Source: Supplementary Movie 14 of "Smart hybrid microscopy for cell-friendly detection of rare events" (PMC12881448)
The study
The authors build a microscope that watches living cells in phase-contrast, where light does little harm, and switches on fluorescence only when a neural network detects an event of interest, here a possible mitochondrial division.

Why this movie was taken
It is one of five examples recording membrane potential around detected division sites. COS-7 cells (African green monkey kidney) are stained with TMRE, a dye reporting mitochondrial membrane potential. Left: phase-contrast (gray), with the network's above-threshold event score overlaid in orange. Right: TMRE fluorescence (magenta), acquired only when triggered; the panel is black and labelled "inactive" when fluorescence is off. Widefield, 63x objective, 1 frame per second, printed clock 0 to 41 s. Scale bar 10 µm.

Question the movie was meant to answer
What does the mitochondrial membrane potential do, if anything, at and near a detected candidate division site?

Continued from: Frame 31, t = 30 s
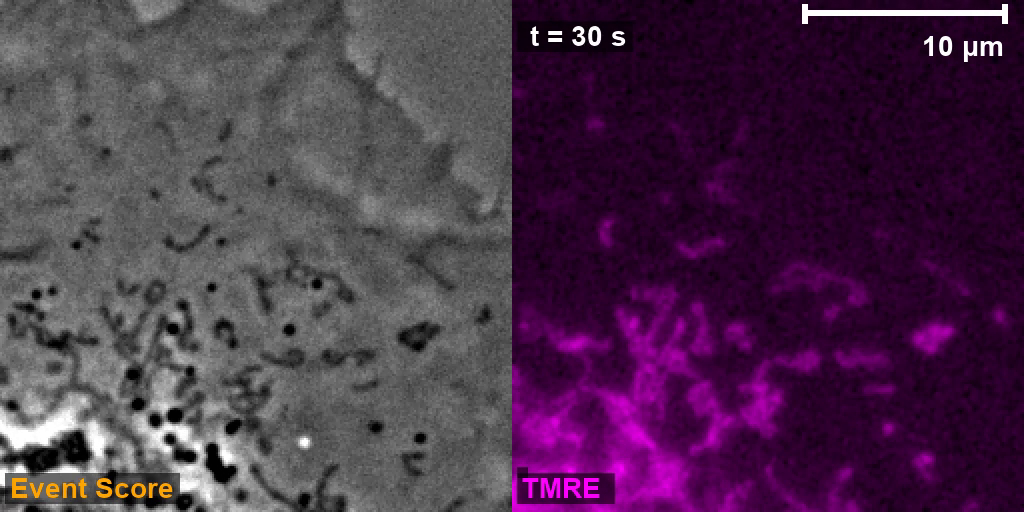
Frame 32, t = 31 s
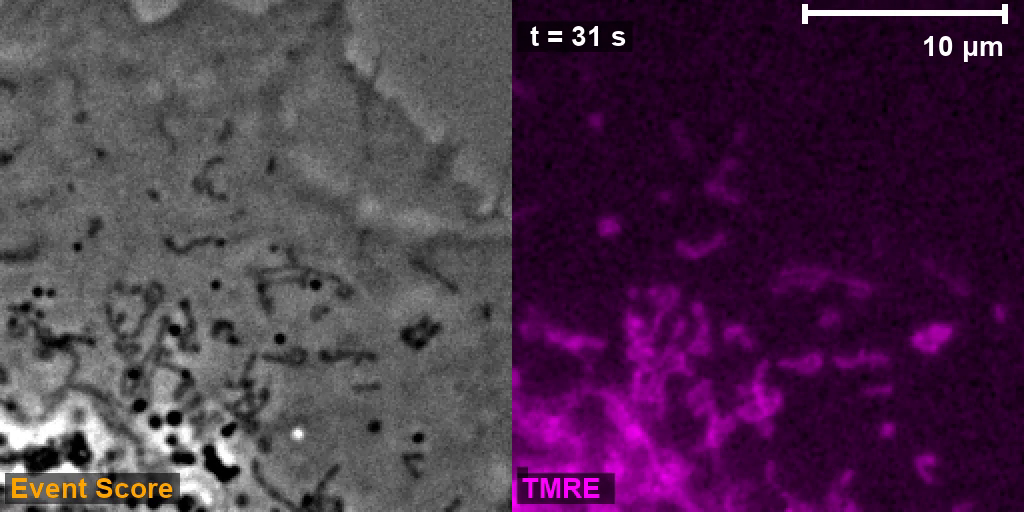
The detached arm keeps its recovered potential, with TMRE still filling the tubule about four seconds after dye first returned. The end facing its former partner swings down until it again meets or overlaps the round body that has stayed near it since before the depolarisation. The dye doesn't extend into that body, so it is probably a droplet or lysosome rather than a polarised fusion partner. The stem remains almost TMRE-free, and the loop flattens from a peak into a dim, stretched thread, so the difference between division products persists.

The ladder-like mitochondrion straightens its upper thread, and a narrow gap now separates this from its neighbour in both channels. Their link at 30 s was therefore probably contact or overlap; with no event score and such a quick parting, neither fusion nor division need be invoked.

The short mitochondrion goes from crescent to compact spot with little further travel. It keeps its TMRE, so it is probably curling up or turning on end rather than swelling through depolarisation.

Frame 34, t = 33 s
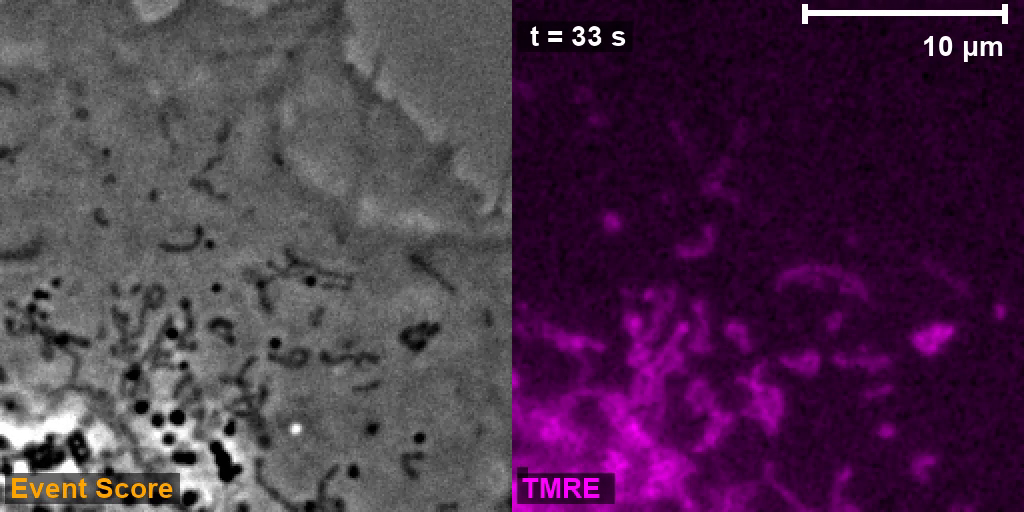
The detached arm stays repolarised and lets go of the round body it met at 31 s. The two still overlap at 32 s as the end facing the former partner kinks upward, and by 33 s the tubule is hooked, with that body clearly separate and without matching TMRE. Their meeting was therefore brief renewed contact or overlap, not lasting fusion. TMRE still follows the arm's new shape about six seconds after dye first returned, so its recovery has survived repeated bending.

The compact mitochondrion across the cell has also regained nearly all its earlier TMRE, so its depolarisation was transient too.

The former partner's loop shows a clearer, smoother TMRE arch at 33 s. Because this arch departs from the phase-contrast outline, movement between the two exposures or better focus could explain it; I wouldn't infer a voltage gain. The stem remains almost TMRE-free below its junction with the thread.

The short mitochondrion opens from a compact spot into a small crescent while keeping its dye, favouring curling or turning on end over swelling. No event score appears, so the network flags no new division.

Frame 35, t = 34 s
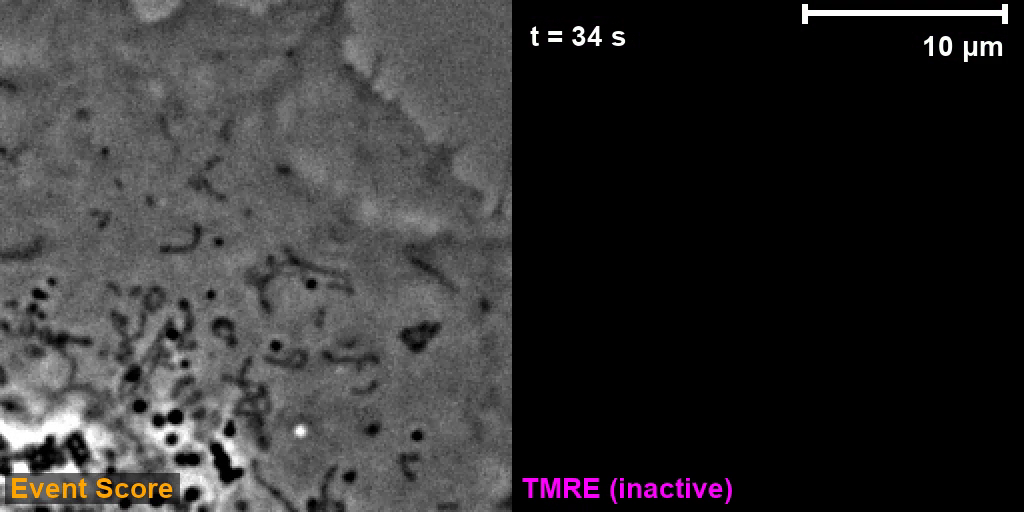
The cell's mitochondria keep moving and reshaping, but their potential is no longer being measured: TMRE acquisition stops at 34 s, so the blank panel isn't a cell-wide depolarisation. Fluorescence has run from 16 to 33 s without a new event score since the division, so the microscope has probably timed out and gone back to watching in phase-contrast.

The detached arm keeps its hook, with the tip facing its former partner upturned, and the round body that left it moves roughly 0.4 µm further away, again arguing against lasting fusion. The arm also remains well separated from the stem and loop, supporting a completed division. Its last reading was polarised, about six seconds after its dye returned; whether that holds now is unknown, as is any late recovery of the stem.

The short mitochondrion's crescent breaks into a ragged cluster, probably by folding or tilting. Nearer the nucleus, an arched mitochondrion looks more ring-like, suggesting curling, though closure can't be confirmed.

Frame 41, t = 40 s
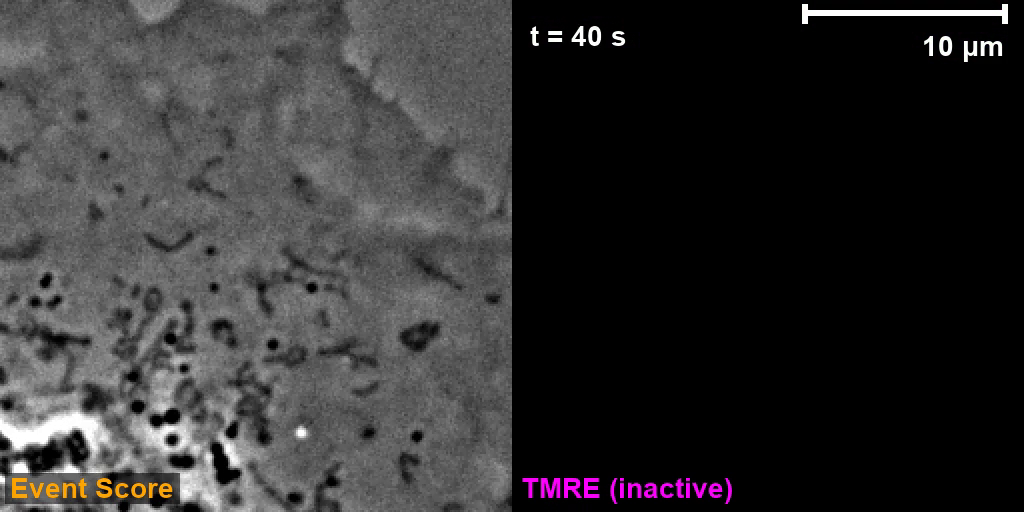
The daughter mitochondrion released by the division stays a separate, flexible tubule: its hook relaxes over several seconds into a shallow arc, then bends in the middle to a wide V by 40 s as the outer end, away from its former partner, lifts. It shifts about half a micrometre over the six seconds, far slower than the short mitochondrion's earlier runs, so jostling or weak, opposing pulls along its length seem likelier than a sustained motor run. The round body stays about 1 µm from its other tip, again showing no attachment.

The short mitochondrion's ragged cluster gathers back into one compact body, supporting folding or tilting over fragmentation. Nearer the nucleus, the arched mitochondrion remains open on one side, so my suggestion at 34 s that it was curling into a ring isn't borne out.

No new event score appears and TMRE stays off. The daughter's shape persists, but as its earlier depolarisation showed, shape in phase-contrast doesn't reveal potential, so whether it remains polarised is unknown.

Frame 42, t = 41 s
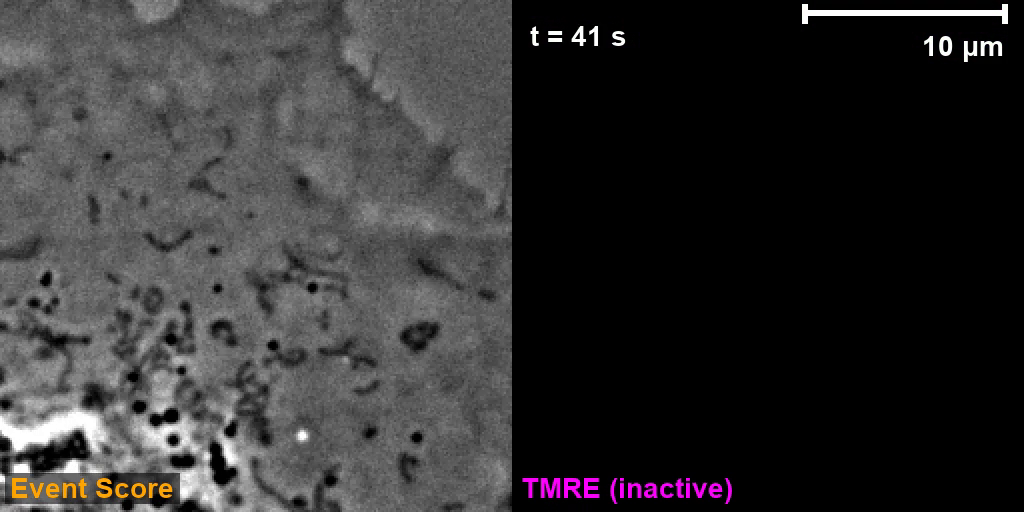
The daughter mitochondrion stays a separate tubule to the end, about 24 seconds after the visible split, keeping its wide V with almost no travel. The short mitochondrion unfolds again, from a compact body to an upright rod about 1.3 µm long, supporting folding or tilting as the cause of its changing outline. Nearer the nucleus, the thread running from a small ring-shaped mitochondrion fades just below the ring; with no event score and only one frame, overlap or focus is as likely as division. One elongated dark body now appears as two, probably touching droplets or lysosomes parting.

With TMRE still off, the answer rests on 16 to 33 s. The daughter kept its potential through the split, lost it about eight seconds later, and began recovering within two seconds. A compact mitochondrion across the cell dipped and recovered over nearly the same seconds without dividing, so the daughter's loss can't be put down to fission. The stem was nearly TMRE-free from the first fluorescence frame, which was probably exposed around the moment of parting. Lacking an earlier TMRE baseline, one division can't show whether low potential preceded constriction.

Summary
This COS-7 cell's mitochondria form a mix of short pieces and branched tubules that constantly bend, shift and touch. Proton pumping holds the matrix negative, so TMRE accumulates where potential is high; phase-contrast shows shape regardless of potential. One arm of a branched mitochondrion narrowed near its branch point, flagged first at 8 s and continuously from 12 to 16 s. TMRE came on at 16 s and showed a polarised arm, a dimmer loop and a nearly TMRE-free stem. By 17 s arm and stem had separated, and their gap reached about 2 µm by 21 s, so division is well supported although Drp1 was not visible. The daughter arm stayed polarised until 24 s, lost its TMRE by 25 s, regained about half at 27 s and held clear dye from 29 to 33 s. A compact mitochondrion across the cell, which did not divide, lost about half its TMRE over 25 to 27 s and recovered alongside. A thin V-shaped mitochondrion near the margin had dipped at 19 to 20 s. The arm bent repeatedly but remained separate to 41 s, its potential unknown once fluorescence stopped at 34 s.

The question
Partly. The split caused no immediate loss in the arm, which was polarised at 16 s and for about seven seconds after the visible split at 17 s. It then depolarised transiently (25–26 s) and recovered (27–33 s). This loss can't be assigned to division: the compact mitochondrion and, less strongly, a small ring near the nucleus dipped and recovered at nearly the same time, while most neighbours kept their dye. Across the site, potential was unequal from the first TMRE frame, the stem staying almost TMRE-free through 33 s. Fluorescence trails phase-contrast by over half a second, so that first frame may coincide with the parting, and the movie can't show whether the stem was low beforehand. This is one event.

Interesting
First, separate mitochondria depolarised nearly together, about nine seconds into fluorescence, and recovered within seconds without changing shape. I am confident of the dips in the arm and the compact mitochondrion, less so of the ring, and unsure of the cause. Light is a candidate, since illuminating a related dye triggers such flickers in myotubes (PMC4244163); so is a calcium rise. Against a simple light effect, a search of two sister TMRE recordings with similar fluorescence duration found no comparable dips. Varying the light dose, adding cyclosporin A and imaging calcium alongside would separate these.

Second, the compact mitochondrion lost potential in steps: its main lobe fell at 25 s and its side lobe a second later. The lobes may be electrically partitioned, or be two mitochondria touching. Photoactivating a matrix GFP in one lobe would show whether they are continuous.

Third, the stem stayed dark in phase-contrast yet almost TMRE-free beside a polarised loop. They may be separate or electrically isolated compartments, or merely overlapping, and the stem may not be mitochondrial at all. Potential-independent matrix labelling with TMRE, then correlative electron microscopy, would tell.

